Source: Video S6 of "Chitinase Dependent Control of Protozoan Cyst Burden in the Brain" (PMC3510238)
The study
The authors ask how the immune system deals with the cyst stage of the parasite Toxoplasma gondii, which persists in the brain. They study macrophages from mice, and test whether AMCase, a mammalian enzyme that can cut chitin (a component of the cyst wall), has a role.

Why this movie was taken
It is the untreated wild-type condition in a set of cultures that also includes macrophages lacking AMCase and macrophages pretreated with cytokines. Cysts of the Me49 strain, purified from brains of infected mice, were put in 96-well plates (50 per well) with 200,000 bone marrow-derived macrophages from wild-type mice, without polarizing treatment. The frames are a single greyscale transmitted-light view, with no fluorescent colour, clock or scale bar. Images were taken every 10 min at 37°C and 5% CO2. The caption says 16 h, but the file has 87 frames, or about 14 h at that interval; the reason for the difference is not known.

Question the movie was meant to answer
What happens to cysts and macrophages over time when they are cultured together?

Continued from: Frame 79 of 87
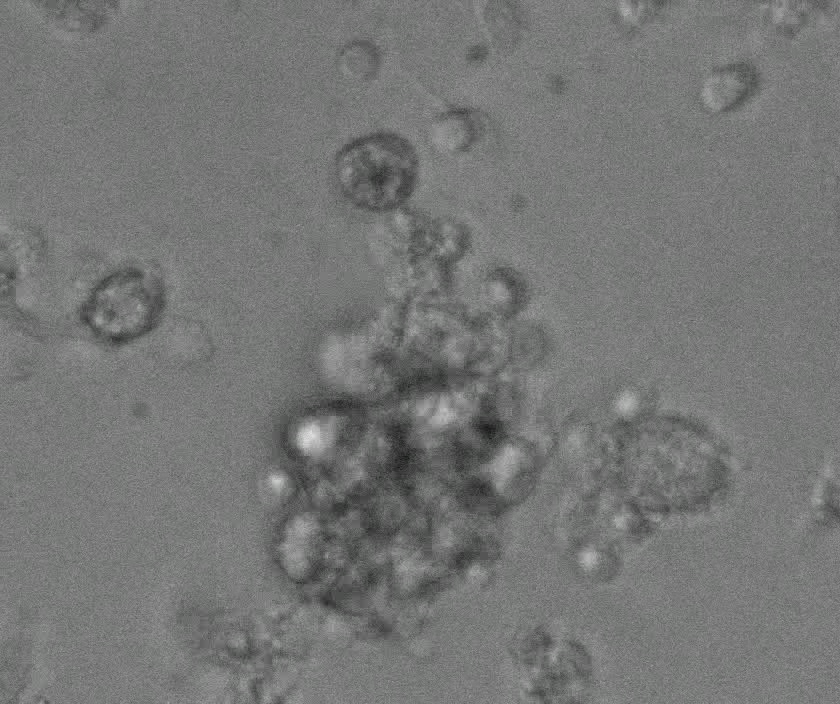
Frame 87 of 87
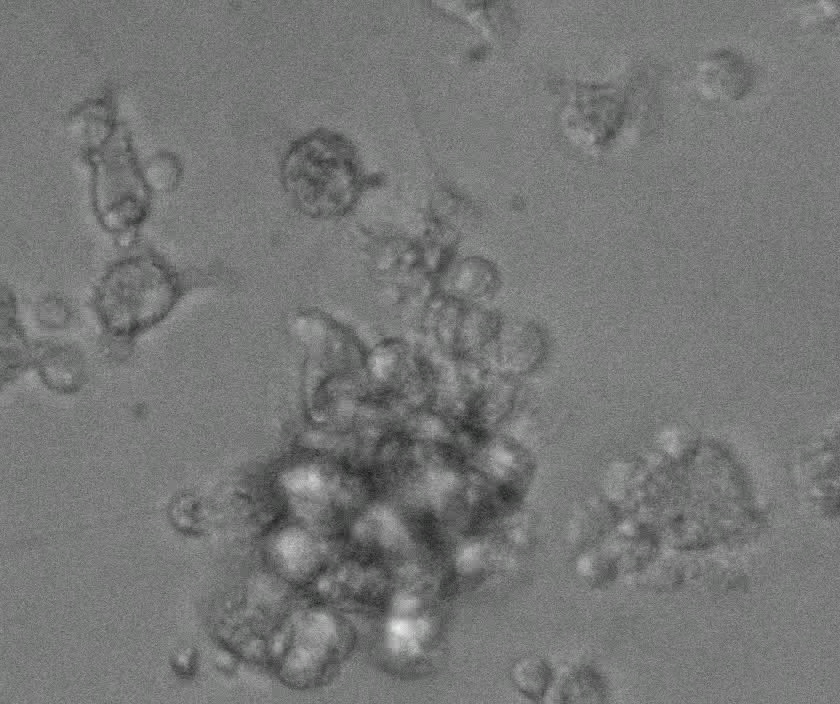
By the end, the macrophages form a mound of rounded, overlapping cells, and the cyst can no longer be recognised. The broad granular body I thought might be remaining cyst does not return. Lobes with bright centres fill its place and rearrange every 10 to 20 minutes, and no smooth rim returns around a single core. This favours wall breakdown, but an altered or intact cyst could still lie hidden beneath.

The macrophages remain active. One spreads along the lower flank and rounded cells accumulate there, while a taut sheet reaches out from the side and is withdrawn or lost within ten minutes as a curved flap projects above it. The separate granular clump flattens into a ragged-edged fan, suggesting adherent, spreading cells.

Over the movie, repeated macrophage recruitment and pulling ended with loss of the visible cyst. Uptake, bradyzoite killing and escape remain unresolved, and AMCase's role needs comparison with the AMCase-deficient cells.

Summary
A Toxoplasma cyst protects its bradyzoites within a sugar-rich wall and is too large for a single macrophage to engulf, so these wild-type macrophages engage it as a changing group. Over the first 2 h (frames 1-14), the cyst rolls and deforms while macrophages gather mainly at one pole, and its exposed rim stays smooth. From about 2 to 7 h, macrophages arrive, spread, pull and sometimes detach. The cyst becomes angular (frame 37, 6 h), then rounds up by 6 h 40 min (frame 41), so the change of shape was reversible and probably came from actomyosin traction. Its size and density do not recover: by then its core is nearly 30% narrower than in the first hour and passes about 80% of background light instead of 68%. From about 8 h 20 min (frame 51), macrophages surround much of the cyst and its wall becomes hard to trace. By 9 h 40 min (frame 59), the core is coarse and lumpy; by about 11 h (frame 68), rounded bodies replace it. A mobile mound remains at 14 h 20 min (frame 87), with no recognisable cyst. Breakdown is likely, but an altered or intact cyst could lie hidden.

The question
The movie answers the question partly. Untreated wild-type macrophages repeatedly contact, pull on and accumulate over the cyst, which shrinks, pales and loses its recognisable form over about 14 h. Frames 1 and 14 show a rimmed, granular cyst; frame 41 a smaller, paler one; frame 59 the rim lost and the core lumpy; frames 68-87 a cell mound in its place. Companion movies favour cyst destruction: a cyst without macrophages stays round and about as wide as at the start, another untreated culture also ends with the cyst lost in a cell mass, and in the labelled wild-type culture the parasite signal breaks into dim patches among macrophages. With AMCase-deficient macrophages, the cyst is also crowded and narrows, but a dark, rounded core can still be seen at the end. These are single cysts, so the comparison fits a role for AMCase without proving it. A granular body briefly reappeared before frame 79, and uptake, killing and escape of bradyzoites are not resolved.

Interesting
1. The cyst narrows and pales for hours before it disappears under cells (frames 1-41), although its outline rounds up after strain. Slow loss of contents or compression could explain this; simple flattening would widen it. I am fairly sure of the trend, less so of its cause, because the AMCase-deficient culture narrows too and focus can change apparent width. Confocal volumes of labelled wall and bradyzoites, with and without myosin inhibition, could test this.

2. Macrophages keep arriving, and a many-celled cap forms before the visible cyst is lost (frames 25-59). Attached cells or cyst material may attract others. In mouse brain, macrophages and microglia accumulate around and inside deteriorating cysts after T cells attack them [PMC7159899]; no T cells were added here. I am moderately sure of recruitment, but several cells also let go, and chance encounters could contribute. Cell tracking around intact cysts, inert beads of similar size and cysts with conditioned medium, with chemokine receptors blocked, could distinguish these.

3. Several macrophages away from the cyst look rounded and coarsely vesicular later (frames 59 and 87), whereas spread cells are prominent at frame 14. This could reflect activation, ingested material or culture stress. I am unsure, because focus and cell identity change. Cyst-free controls, fluorescent bradyzoites and lysosome and viability dyes would help.

